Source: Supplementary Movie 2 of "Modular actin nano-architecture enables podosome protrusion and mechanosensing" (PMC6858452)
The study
The authors use super-resolution and live imaging of primary human dendritic cells, grown from blood monocytes, to examine how actin and its partner proteins are organised in podosomes, and compare cells on stiff and soft silicone (PDMS). Podosomes are small actin-based protrusions used for invasion and local matrix degradation; they were already known to have an actin-rich core surrounded by adaptor proteins such as vinculin.

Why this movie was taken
It is the stiff-substrate (PDMS, about 800 kPa) live recording; a companion movie shows the soft substrate. The cell expresses Lifeact-GFP (labels filamentous actin, shown in magenta) and vinculin-mCherry (adhesion adaptor protein, shown in green). Panels left to right: actin, vinculin, merged. Airyscan confocal, 63x objective, 37 °C, one image every 15 s; printed clock 0 to 25 min. A scale bar is drawn but its length is not stated.

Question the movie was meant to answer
How do actin and vinculin behave over time in a podosome cluster on a stiff substrate?

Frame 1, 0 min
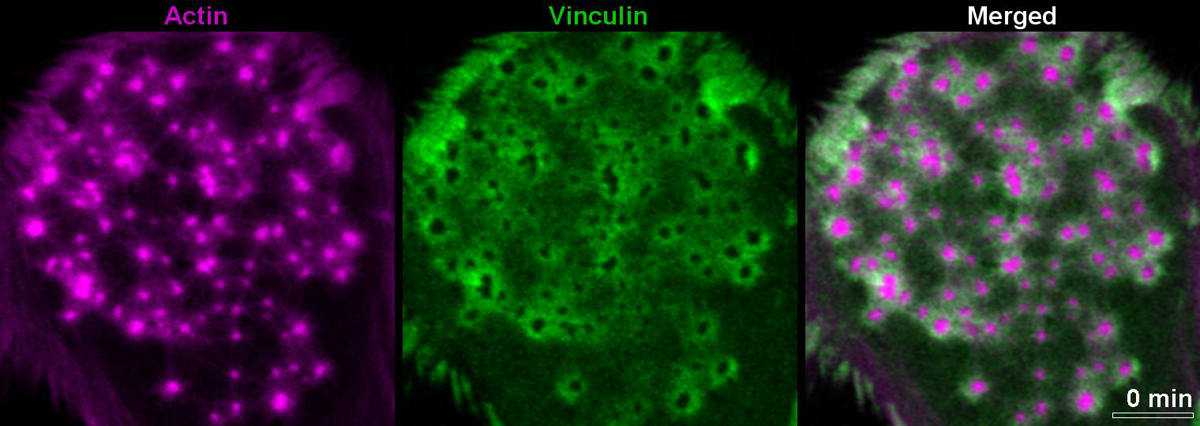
The dendritic cell is gripping a stiff PDMS surface through a large cluster of podosomes. Lifeact marks each one as a compact actin core, and vinculin surrounds the cores, leaving dark holes where they sit. From other work, Arp2/3 builds the core as a branched network that pushes on the membrane, while integrins, talin and vinculin anchor the surrounding ring. Myosin-bearing filaments link core to ring and neighbouring podosomes to each other, so the core's push is balanced by pull on the ring. Vinculin recruitment generally rises with tension, so its distribution gives an indirect readout of load; this recording asks how both proteins behave over 25 minutes when the substrate barely yields.

At the start the cluster is well established. Its cores differ in size and brightness, probably reflecting different stages of growth or disassembly, and some touch or share one vinculin-lined hole, which could mean fusion, splitting or chance crowding. Faint actin strands and haze join many cores, consistent with a connecting network, and vinculin spreads between packed podosomes, whereas the sparser ones outside the main cluster have more separate rings. At the cell margin, vinculin also forms short streaks and dense patches, probably focal-type adhesions and ruffling or spreading edge. One frame cannot show turnover.

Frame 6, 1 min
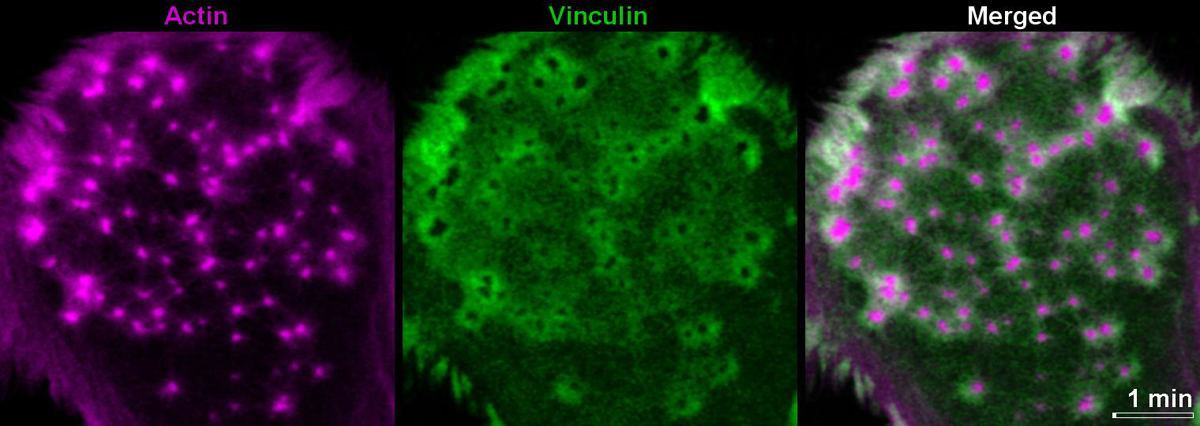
Within just over a minute, the cluster is remodelling core by core, with disassembly outpacing growth in its interior. A large, multi-lobed core near the centre breaks into smaller spots and fades over successive frames, and the vinculin-lined hole it occupied closes. Other interior cores shrink, while at least one small neighbour brightens, so differences in core size do partly reflect growth and disassembly. A row of cores also becomes more distinct toward the upper right of the cluster.

Vinculin loses its ring pattern across much of the interior and around the outlying lower podosomes, leaving a more even haze, often while a smaller core remains. Interior Lifeact signal falls by about a quarter and vinculin by about a tenth. The cell margin does the opposite: its left-hand band gains both actin and vinculin, which argues against bleaching or focus alone and suggests that cytoskeleton is shifting from podosomes toward the spreading edge, although frame-by-frame brightness scaling could exaggerate the contrast. Probably, as a core loses branched actin, it pushes less, tension on its ring falls and vinculin is released; the order of these steps is not resolved here.

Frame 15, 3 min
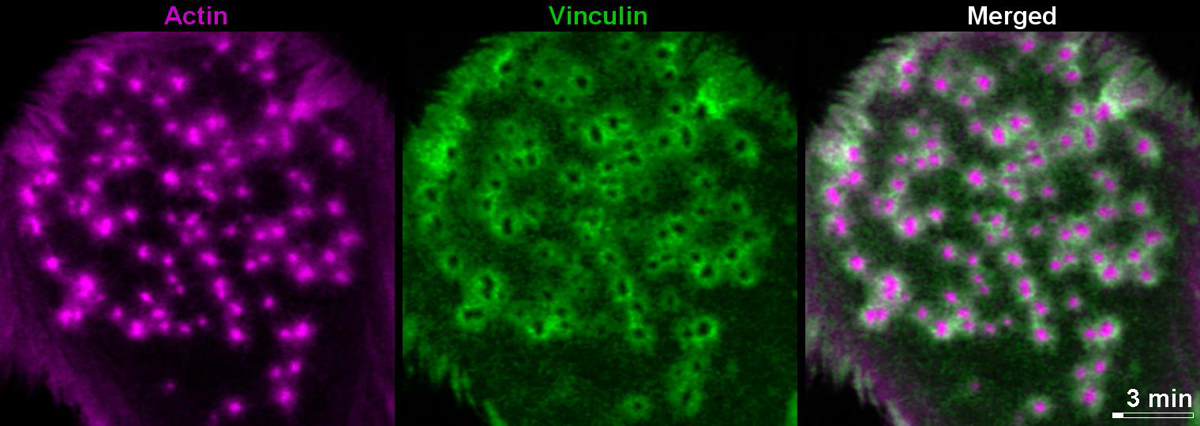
The cluster has swung back toward assembly: many small interior cores that survived the earlier loss regain Lifeact signal, and vinculin gathers around them into distinct rings with dark centres. Rings sharpen first along the row of cores leading to the dense vinculin patch at the margin, then across much of the interior within about a minute. The earlier loss was therefore largely reversible weakening of persisting podosomes, not mainly their elimination. Probably, renewed branched-actin growth raises core push and ring tension, so vinculin is retained again; core and ring recover too closely together to show which leads.

Podosomes still turn over individually. That same row later dims and breaks up, several larger cores split into clusters of smaller spots around a weaker centre, and one outlying core nearly disappears. These opposite changes argue against refocusing alone, although it could exaggerate the widespread sharpening. Neighbours recovering together may be mechanically coupled through the connecting actin network, but shared signalling could also do this.

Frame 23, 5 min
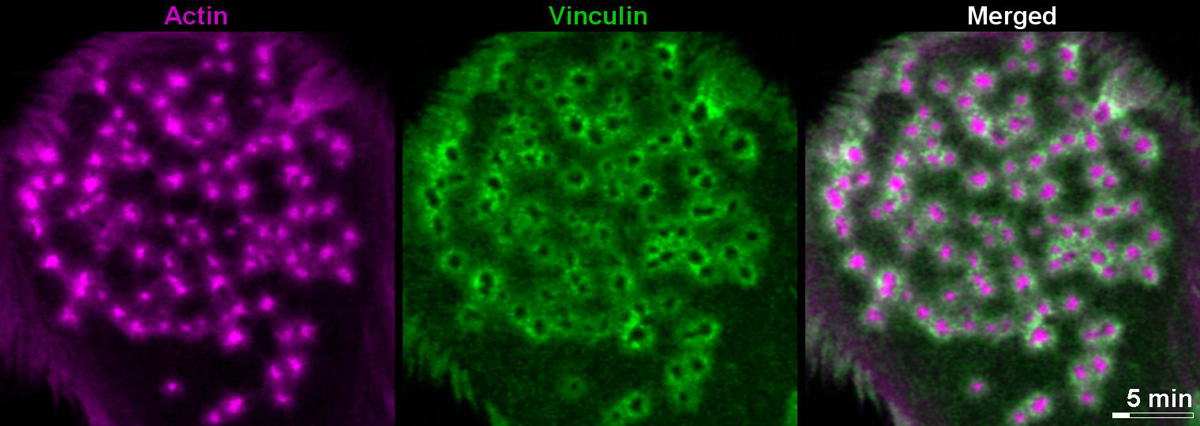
The cluster keeps its overall layout while its podosomes turn over and reorganise, with vinculin now forming sharper, more continuous rings. On the right flank, merged cores resolve into many small, closely packed ones, and vinculin forms a honeycomb of shared walls around them. This suggests that neighbouring podosomes share adhesion and load, probably through the actin network joining them. Near the dense marginal patch, the row that had broken up re-forms out of diffuse actin as an arc of distinct cores, so here new assembly happens where podosomes had recently stood.

Loss continues alongside this growth: one bright core left of centre fades gradually over about two minutes while its immediate neighbour first brightens, then weakens. At the upper edge, clustered cores spread into an arc around a dimmer centre, consistent with splitting or local replacement.

Below the cluster, the isolated podosome that began with a strong core and ring, then shrank to a faint core in a diffuse vinculin haze, now recovers at the same site. Vinculin around it rises together with the core, and a dim centre reappears, so this is a podosome rebuilding itself rather than a core forming ahead of its first ring.

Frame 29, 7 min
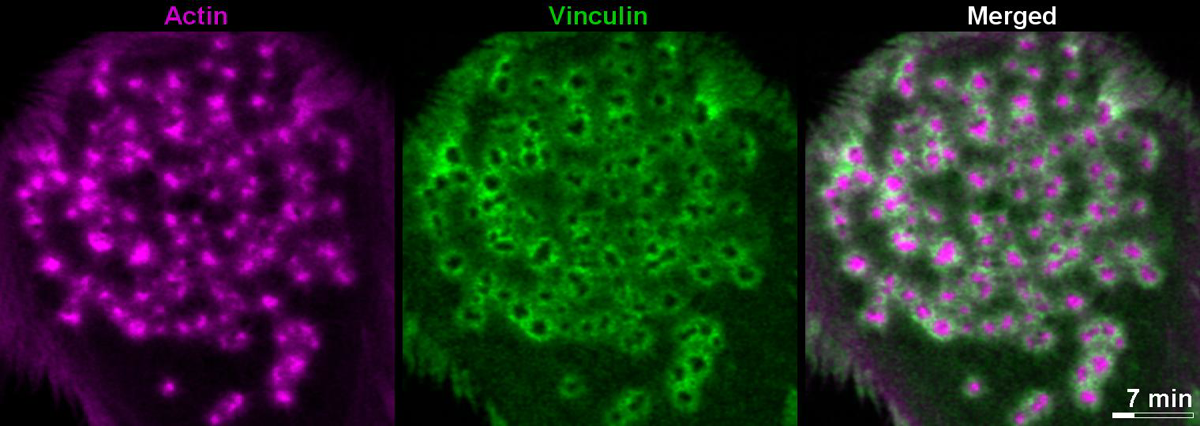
The cluster is redistributing actin between podosomes, with some cores growing strongly while others nearby disassemble, so the overall layout holds. In the left interior, a small core enlarges steadily over about a minute and a half, and beside it a second large core condenses where there had been only faint, diffuse actin. Vinculin builds up around both as they grow, consistent with greater core push loading the ring, though neither protein clearly leads.

Over the same period, a large double core at the lower left breaks into small fragments and dims, and a compact core in the lower interior disperses into weak spots. The bright core at the lower edge also fades, and its dense vinculin collar thins. Neighbours may compete for actin or Arp2/3, but independent turnover would look similar.

Below the cluster, the isolated podosome keeps regaining actin, and its vinculin closes into a clear ring again at almost the strength it had at the start. Core and ring have fallen and risen together there, as expected if the same podosome cycles on a lasting adhesion site.

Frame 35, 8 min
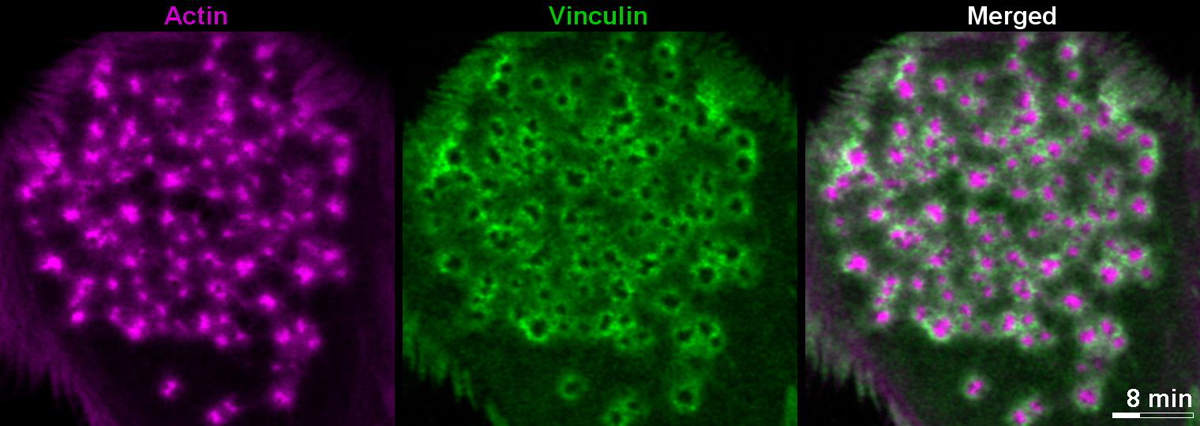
The podosomes that grew most in the last interval are now disassembling, so a large core here is a short-lived peak rather than a stable end state. In the left interior, the two big cores break up in turn: one shrinks and fragments first, while its neighbour stays bright for roughly another half minute before splitting into weak spots. Vinculin crowds into ragged walls between the fragments, then loses its clear rings as actin falls. Probably the branched network comes apart from within, and the ring rearranges before it unloads. A small core just above them strengthens, so actin may be passing to neighbours, although independent cycles would look similar.

In the chain below the cluster, a middle core and its vinculin collar decline together within about a minute while podosomes at either end persist, showing locally controlled turnover. The nearby isolated podosome has enlarged its core within a clear vinculin ring, and the core is now lobed, so its recovery has overtaken simple refilling of a single spot. Cores and rings also strengthen along the right edge.

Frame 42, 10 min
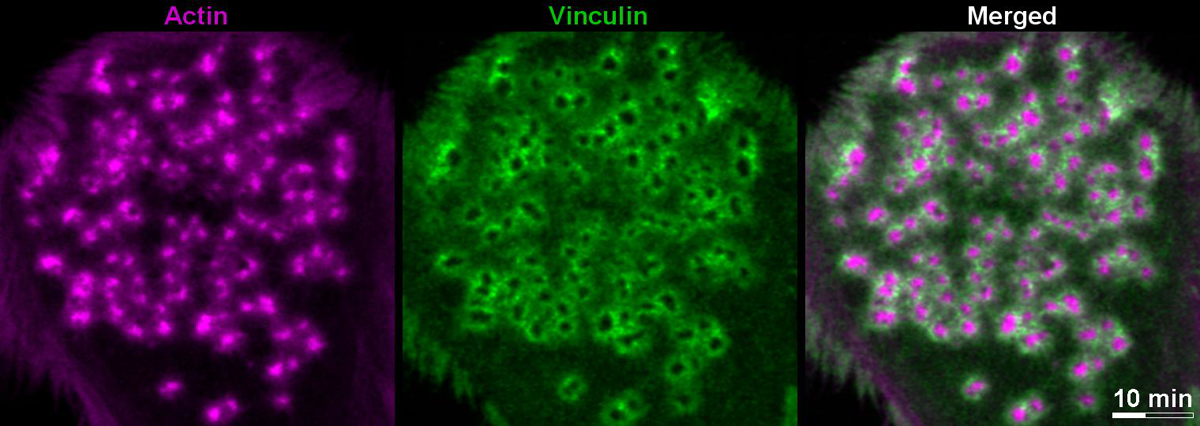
The cluster keeps turning over, and several large cores now appear to disassemble by hollowing out. A bright core left of centre stays compact for about a minute, then opens into an uneven actin ring around a dark middle. Another, lower in the interior, hollows similarly and becomes an open arc of spots. This supports the earlier idea that a core comes apart from within: probably its older central actin depolymerises or is severed while actin persists at its edge, although splitting into daughter cores could look the same.

The large core near the centre fragments and fades, so a podosome-poor gap widens, with mostly diffuse vinculin. Meanwhile, a strong core assembles in the upper left interior from diffuse actin, and lower-left cores pack together within thick, shared vinculin walls.

In the chain below the cluster, a core and vinculin ring re-form near the vacated middle while the podosome at the lower end weakens. Actin could be redistributing locally, but independent turnover remains possible.

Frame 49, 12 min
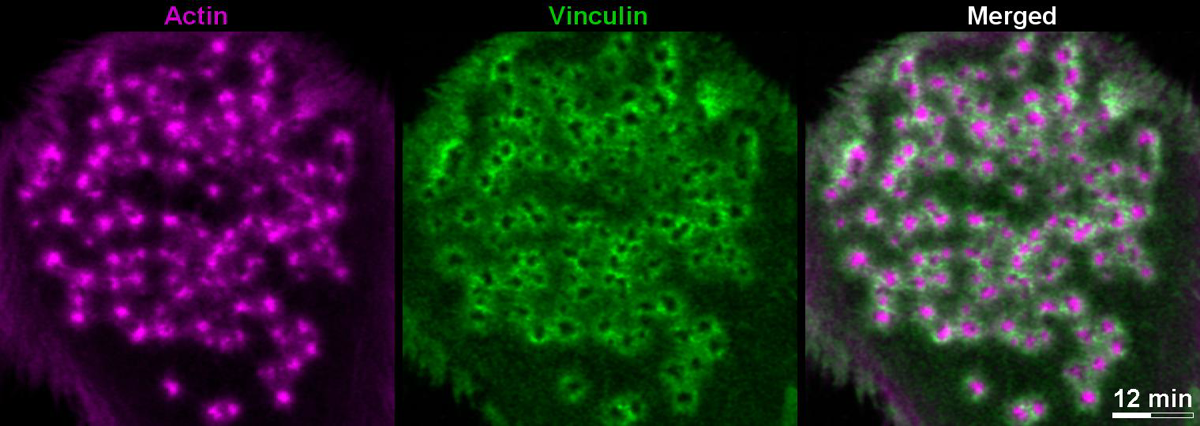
The cluster is exchanging large podosomes for smaller, more evenly spaced ones, and cores that open up meet different fates. In the lower interior, the hollowed core shrinks to an arc and then vanishes, so there hollowing did lead to loss. In the upper interior, by contrast, a loose actin arc gives way to a compact core that keeps growing, so diffuse actin can probably seed a successor. The strong upper-left core noted earlier disperses into weak spots within about a minute, and discrete cores later strengthen nearby.

A new core appears inside the podosome-poor gap and brightens over about a minute. Vinculin gathers around it in step, and a dim centre opens in the vinculin as the core grows, so core and ring assemble together there within the time resolution. Podosomes therefore need not form directly beside existing ones.

At the right edge, two podosomes had shared an elongated vinculin loop. The lower core fades while the upper one stays, and the loop's outward-facing wall persists along the vacated half, perhaps held by the surviving core or by filaments anchored toward the cell margin. The weakened lower-end podosome of the chain recovers, while the re-formed core beside it disperses.

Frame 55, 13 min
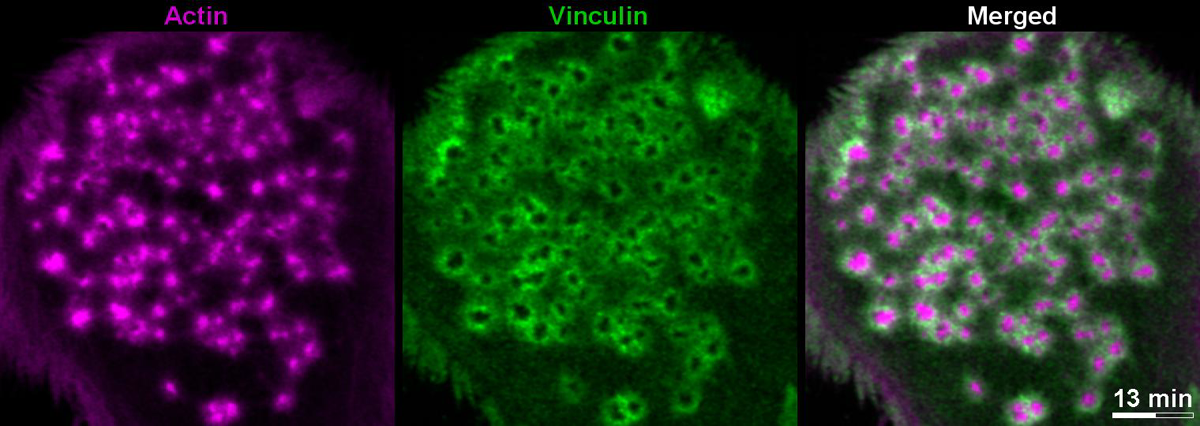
The cluster is shifting its actin again: large podosomes in the upper interior and right flank disassemble while those at the lower left and in the sparse gap grow. In the upper interior, a compact core breaks into small spots within about 45 seconds, joining a field of weak cores in actin haze. At the lower left, cores enlarge and crowd together within thicker vinculin walls, consistent with greater push and ring loading.

The new core in the gap brightens for about another minute, but its vinculin ring peaks sooner and is already thinning while the core is still at its brightest. The ring can therefore begin to unload before the core visibly comes apart, perhaps because its pull on the surrounding actin network slackens first. Another core strengthens to its right, so sparse regions can be repopulated, perhaps because more monomer or membrane area is available there.

At the right edge, the shared vinculin loop fades gradually along with the actin inside it, leaving one weakening core at its upper end. Below the cluster, the isolated podosome shrinks and its ring blurs, while its neighbouring group grows, so the recovery there was again temporary.

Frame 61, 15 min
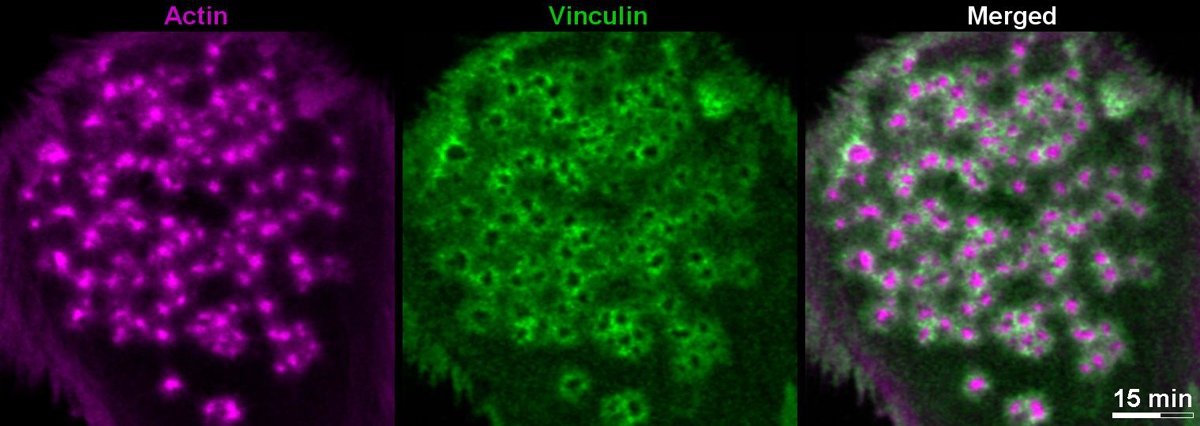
The cluster swings back toward assembly where it had weakened, while podosomes that had grown large lose actin. In the upper interior, the field of weak cores and actin haze condenses into brighter, discrete cores, most clearly in rows along its lower border, and vinculin forms sharper rings around them. Diffuse actin left by disassembly therefore seems able to support a new round of nucleation, probably through Arp2/3.

Over the same period, a large lobed core in the left interior opens around a dim centre, then breaks into small spots. The big lower-left cores shrink and their thick vinculin walls thin, and the core in the gap dwindles gradually, so that repopulation was modest and temporary.

The cluster also begins to give up ground at its lower right flank. The outermost podosome there turns from a compact core into haze within about 45 seconds, while a vinculin ring with a dark centre remains for roughly another half minute, so at the cluster's edge adhesion can briefly outlast protrusion. The podosome at the chain's lower end goes the same way: its core vanishes within about 45 seconds and its ring fades soon after, while those above draw into a compact group. Nearby, the isolated podosome regrows and regains a clear vinculin ring, consistent with repeated cycles of core growth and ring loading, although two cycles do not establish a regular rhythm.

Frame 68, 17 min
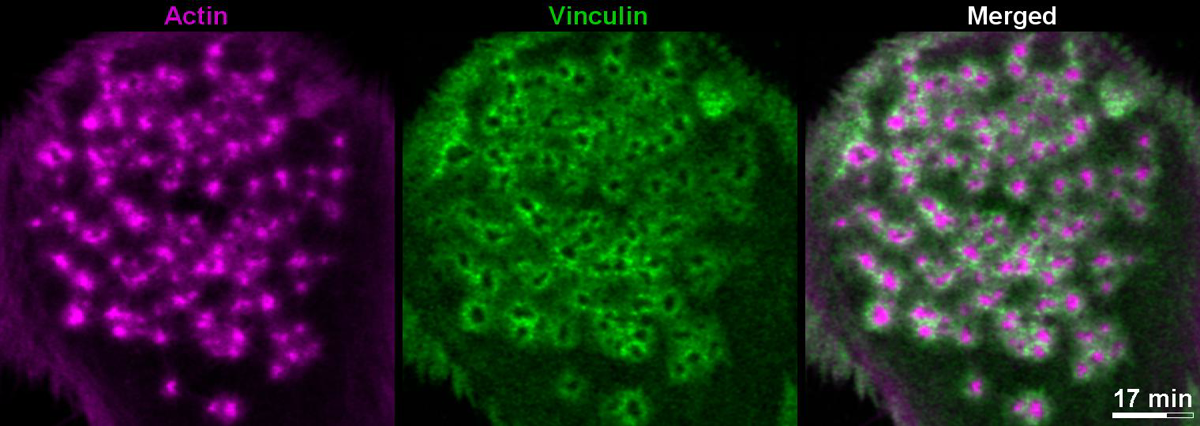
The cluster keeps moving actin from one site to another, and most of the rows that had just condensed in the upper interior loosen again into smaller spots and haze. Assembly resumes beside the sparse central gap. On its left, an elongated pair of cores builds from weak actin over about a minute within an elongated vinculin collar, and a core on its upper edge strengthens as its ring clears. Below the gap, a bright right-hand core disperses while a row just beneath it brightens within shared vinculin walls, consistent with local redistribution of actin, though independent cycles remain possible.

At the lower left, a core enlarges as vinculin tightens into a thick ring, probably reflecting greater core push and ring load. A large core near the left margin instead opens around a dim centre.

On the lower right flank, the vacated site is not rebuilt: its ring vinculin drains away and only a small actin streak is left beside the next podosome inward. Unlike the interior turnover, this looks like a lasting retreat of the cluster's border.

Below the cluster, the isolated podosome shrinks and its ring blurs again, strengthening the case for repeated, coupled core–ring fluctuations at one persistent site. Its neighbours remain strong, so this is unlikely to be focus alone.

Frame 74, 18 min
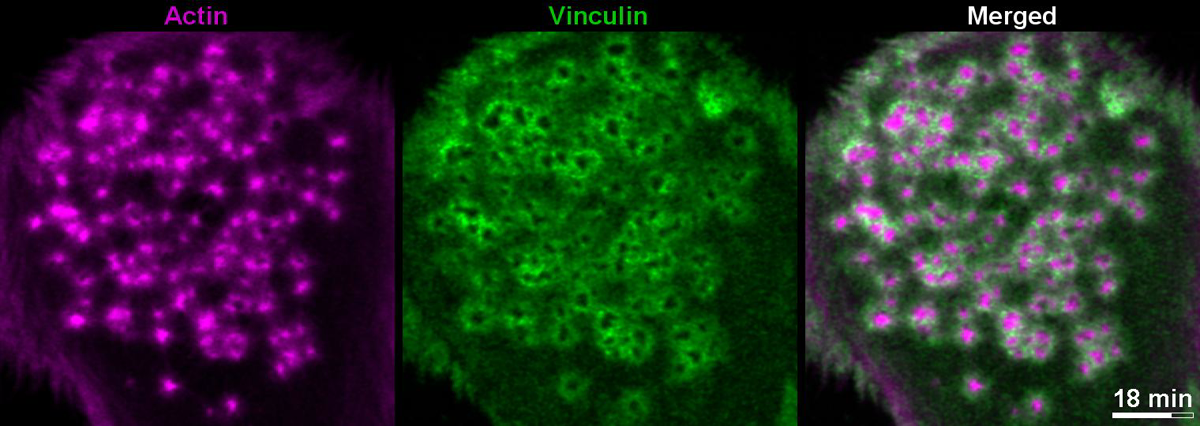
The cluster shifts actin toward its upper-left interior and left flank while podosomes beside the central gap disassemble. In the upper left, one core enlarges and two neighbours strengthen within about 45 seconds, and vinculin thickens into shared walls around all three, again consistent with greater push and ring load. Just below, weak spots condense into a row with one dominant core. Toward the left margin, separate cores grow and crowd into a bright elongated group that gains dense vinculin.

The elongated pair that had just built up left of the gap fades within about 45 seconds to a faint, irregular ring of actin, and its vinculin collar disperses, so its assembly was brief and the sparse zone widens. The large lower-left core shrinks and its thick ring loosens.

Below the cluster, the isolated podosome holds its core and clear ring while the neighbouring group shrinks to one small core with weaker vinculin. Their opposite behaviour in successive intervals suggests locally controlled cycles, possibly with competition for actin, rather than one cluster-wide rhythm.

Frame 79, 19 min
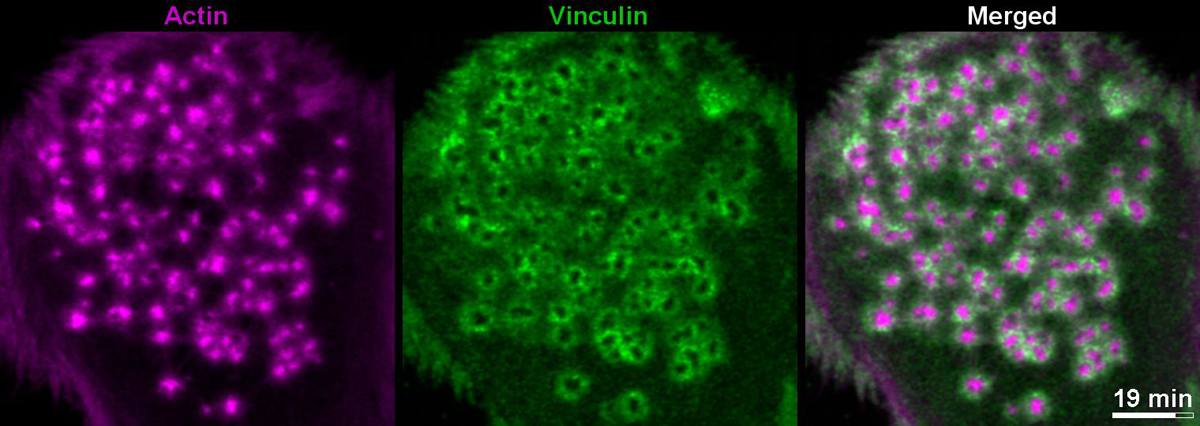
The cluster is spreading actin from a few large podosomes into many separate ones, and vinculin changes with it. In the upper left, the dominant core opens around a dim centre within about 30 seconds, then loosens into an arc of spots, again consistent with loss from within. Its thick, shared vinculin walls give way to smaller individual rings. The row just below disperses into haze, while a compact core grows at its left end.

To the right, weak spots and haze condense into discrete cores in the upper interior. Another core condenses below the gap, beside a strengthening row, and vinculin rings sharpen around them. This again suggests that loose actin can seed new assembly, probably through Arp2/3.

Below the cluster, the isolated podosome's ring thickens while its shrunken neighbour regrows a core and clear ring. Their joint recovery weakens the suggestion of competition between them; independent cycles that sometimes coincide fit better.

